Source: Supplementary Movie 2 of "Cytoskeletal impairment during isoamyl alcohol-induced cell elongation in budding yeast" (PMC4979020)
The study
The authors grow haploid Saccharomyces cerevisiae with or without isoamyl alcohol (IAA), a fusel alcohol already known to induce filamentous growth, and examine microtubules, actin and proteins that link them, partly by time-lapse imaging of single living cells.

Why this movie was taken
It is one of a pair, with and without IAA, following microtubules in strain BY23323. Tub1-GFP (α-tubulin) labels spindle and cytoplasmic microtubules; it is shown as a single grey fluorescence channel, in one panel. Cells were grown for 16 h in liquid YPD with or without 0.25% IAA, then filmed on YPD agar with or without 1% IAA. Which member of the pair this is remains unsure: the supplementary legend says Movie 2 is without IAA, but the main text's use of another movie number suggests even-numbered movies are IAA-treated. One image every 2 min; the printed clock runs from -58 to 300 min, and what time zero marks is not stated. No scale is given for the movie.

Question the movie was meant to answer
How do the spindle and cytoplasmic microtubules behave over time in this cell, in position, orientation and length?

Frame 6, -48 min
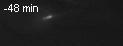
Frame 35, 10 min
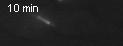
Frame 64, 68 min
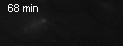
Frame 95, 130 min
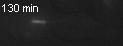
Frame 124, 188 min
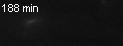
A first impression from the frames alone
A bipolar spindle persists for over two and a half hours without entering the bud. Seen: Tub1-GFP forms a rod with spots at its ends from about -6 min. It is still a continuous rod at 146-154 min, and no pole enters the bud. Known: alignment before anaphase normally takes some tens of minutes. Inference: a checkpoint delay (spindle assembly, morphogenesis or spindle position) or a stalled early anaphase. The elongated bud fits the isoamyl alcohol member of the pair, which contradicts the legend, but one cell cannot show that the drug is the cause.

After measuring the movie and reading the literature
Spindle stuck in mother cell under isoamyl alcohol
In one elongated yeast cell the spindle, the machine that separates chromosomes, stayed in the mother for over two and a half hours without stretching into the bud, then bent and faded; the paper already shows 76 minutes of this same cell as its isoamyl-alcohol example.

What cannot be tested comes first. Only tubulin is labelled, in one cell and one focal plane, so cell-cycle stage, checkpoint and cause are not shown, and no untreated onset-to-anaphase time could be measured.

What is seen, in 1 of 1 cell: a rod about 11-12 px long is already present from -30 to -18 min, earlier than the first reader wrote. Its window medians are then mostly 16-20 px until 154 min, at least 160 min after -6, with wide single-frame scatter as it tilts and defocuses. It swings, backs away from the neck (bud-side end from x 48 to 40; neck near 51-53) and partly returns (45). Brief contacts occur at 8 and 142 min; there is no sustained entry. The same fit on 1 untreated cell of this strain (Movie 1) finds a spindle of 50-58 px across the neck at 26-38 min.

The movie's identity is settled. The Fig. 4A +IAA panels are this cell at the same clock times, and the -IAA panels are Movie 1. The Bim1 pair follows the same order in Fig. 6B. The supplementary legend is swapped for both pairs checked; the first reader guessed correctly.

That makes the finding largely ordinary. The authors present this cell as their treated example, say oscillation 'continued for a longer time', and propose that misorientation delays the cycle. They report 48.8% misoriented, incompletely elongated spindles, and G2/M accumulation. Left as new are the time outside 0-76 min and the numbers. Elsewhere, elongated elm1 fus3 cells kept an undivided nucleus for 8 h in 6 of 14 cells (PMC4671653).

I favour a pre-anaphase hold in the presence of IAA (about 60%, inferred). Slow lengthening also fits a stalled early anaphase. The strain is not wild type: BY23323 carries nud1-44 and an SPC42-tem1 fusion, linked to astral-microtubule and position-checkpoint defects (PMC8750578). The genotype alone is not sufficient, since Movie 1's cell divides; its contribution is untested. A short Bim1 body persists for 122 min with IAA in another strain (Movie 8), but its neck is not visible, so this is weak support.

At 156 min the rod bends and its fitted signal halves, while diffuse signal falls 19% in the mother and 29% in the bud. Breakdown in the mother is known for some mispositioned spindles (PMC4887205). But a similar dip at 66-74 min recovered, and a dim rod returned at 184 min, so tilt or light damage remains possible.

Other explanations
1. Stalled early anaphase in the mother, with a spindle-position delay. For: 20-24 px rods at 90-94 and 138-152 min, position in the mother. Against: mispositioned anaphase spindles normally become much longer. About 25%.
2. Strain defect alone (nud1-44, Spc42-tem1). For: known nud1-44 phenotypes. Against: 1 of 1 untreated cell divides; a proxy hold in Bim1 Movie 8 without that genotype, where the bud is not clearly visible. About 10% as sole cause, about 40% as contributor.
3. Phototoxicity or agar stress. For: 2-min imaging for 6 h, falling signal. Against: 1 of 1 untreated Tub1-GFP cell, same interval, divides and forms a new short spindle; exposure and light dose are not given. About 15% as sole cause of the hold, about 40% for the late fading.
4. A pole crossed the neck out of focus. Against: both ends are often visible in the mother and the rod returns after each defocus. About 5% for sustained crossing; brief contact is not excluded.
5. Spindle-assembly, morphogenesis (Swe1) or position checkpoint: not separable with this marker. Swe1-dependent G2 delay is known in elongated mutants.
Rivals overlap and need not sum to 100%.

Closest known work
Nearest: PMC4979020 (source, opened). Same cell, same reading (prolonged oscillation, cycle delay). Left as new: only the record outside 0-76 min and the numbers.
PMC4671653 (passages opened): haploid elm1 fus3 elongated cells with Swe1-linked G2 delay; in 6 of 14 cells the nucleus stayed undivided by 8 h, and the nucleus is usually near the neck before dividing. Same kind of hold; differs in cause (mutations, no IAA) and marker (histone).
PMC4887205 (passages opened): GFP-tubulin time-lapse of mispositioned anaphase spindles in kar9 dynein-depleted cells; most hold, a few break down in the mother. Differs: elongated anaphase spindles, no IAA.
PMC8750578 (passages opened): nud1-44 linked to astral-microtubule and spindle-position defects; Tem1 tethered to poles bypasses the position checkpoint. Relevant to the strain only.
PMC305870 (nud1 paper): tried, not in the open collection.

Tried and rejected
First line fit timed out with no output; replaced in a check. Half-maximum thresholding underestimates rods with unequal ends. Frames at about -52 to -32 min are badly defocused; fits with sigma of 2.2 or more were left out of medians. Movie 1 pre-anaphase fits are corrupted by defocus, so no control delay time is claimed. Automatic Bim1 lengths fail for Movie 7, where thresholding picks up the cell outline; Movie 7 was judged by eye. In Movie 8 the thresholded length is 11-22 px in all but three defocused or blank early frames (0, 0, 35).
A faint spot low in the mother (x 26, y 33) strengthens gradually from about 60 min, before the 156-min event, so it is not evidence of a second nucleus.
Cytoplasmic microtubule entering the bud: ridge above threshold in 71% of frames at 100-156 min, against 0% in the lower control patch and 21% in the distal bud, but only 5% at 60-100 min, where controls gave 10% and 20%. Compression blocks make this suggestive only; not claimed.

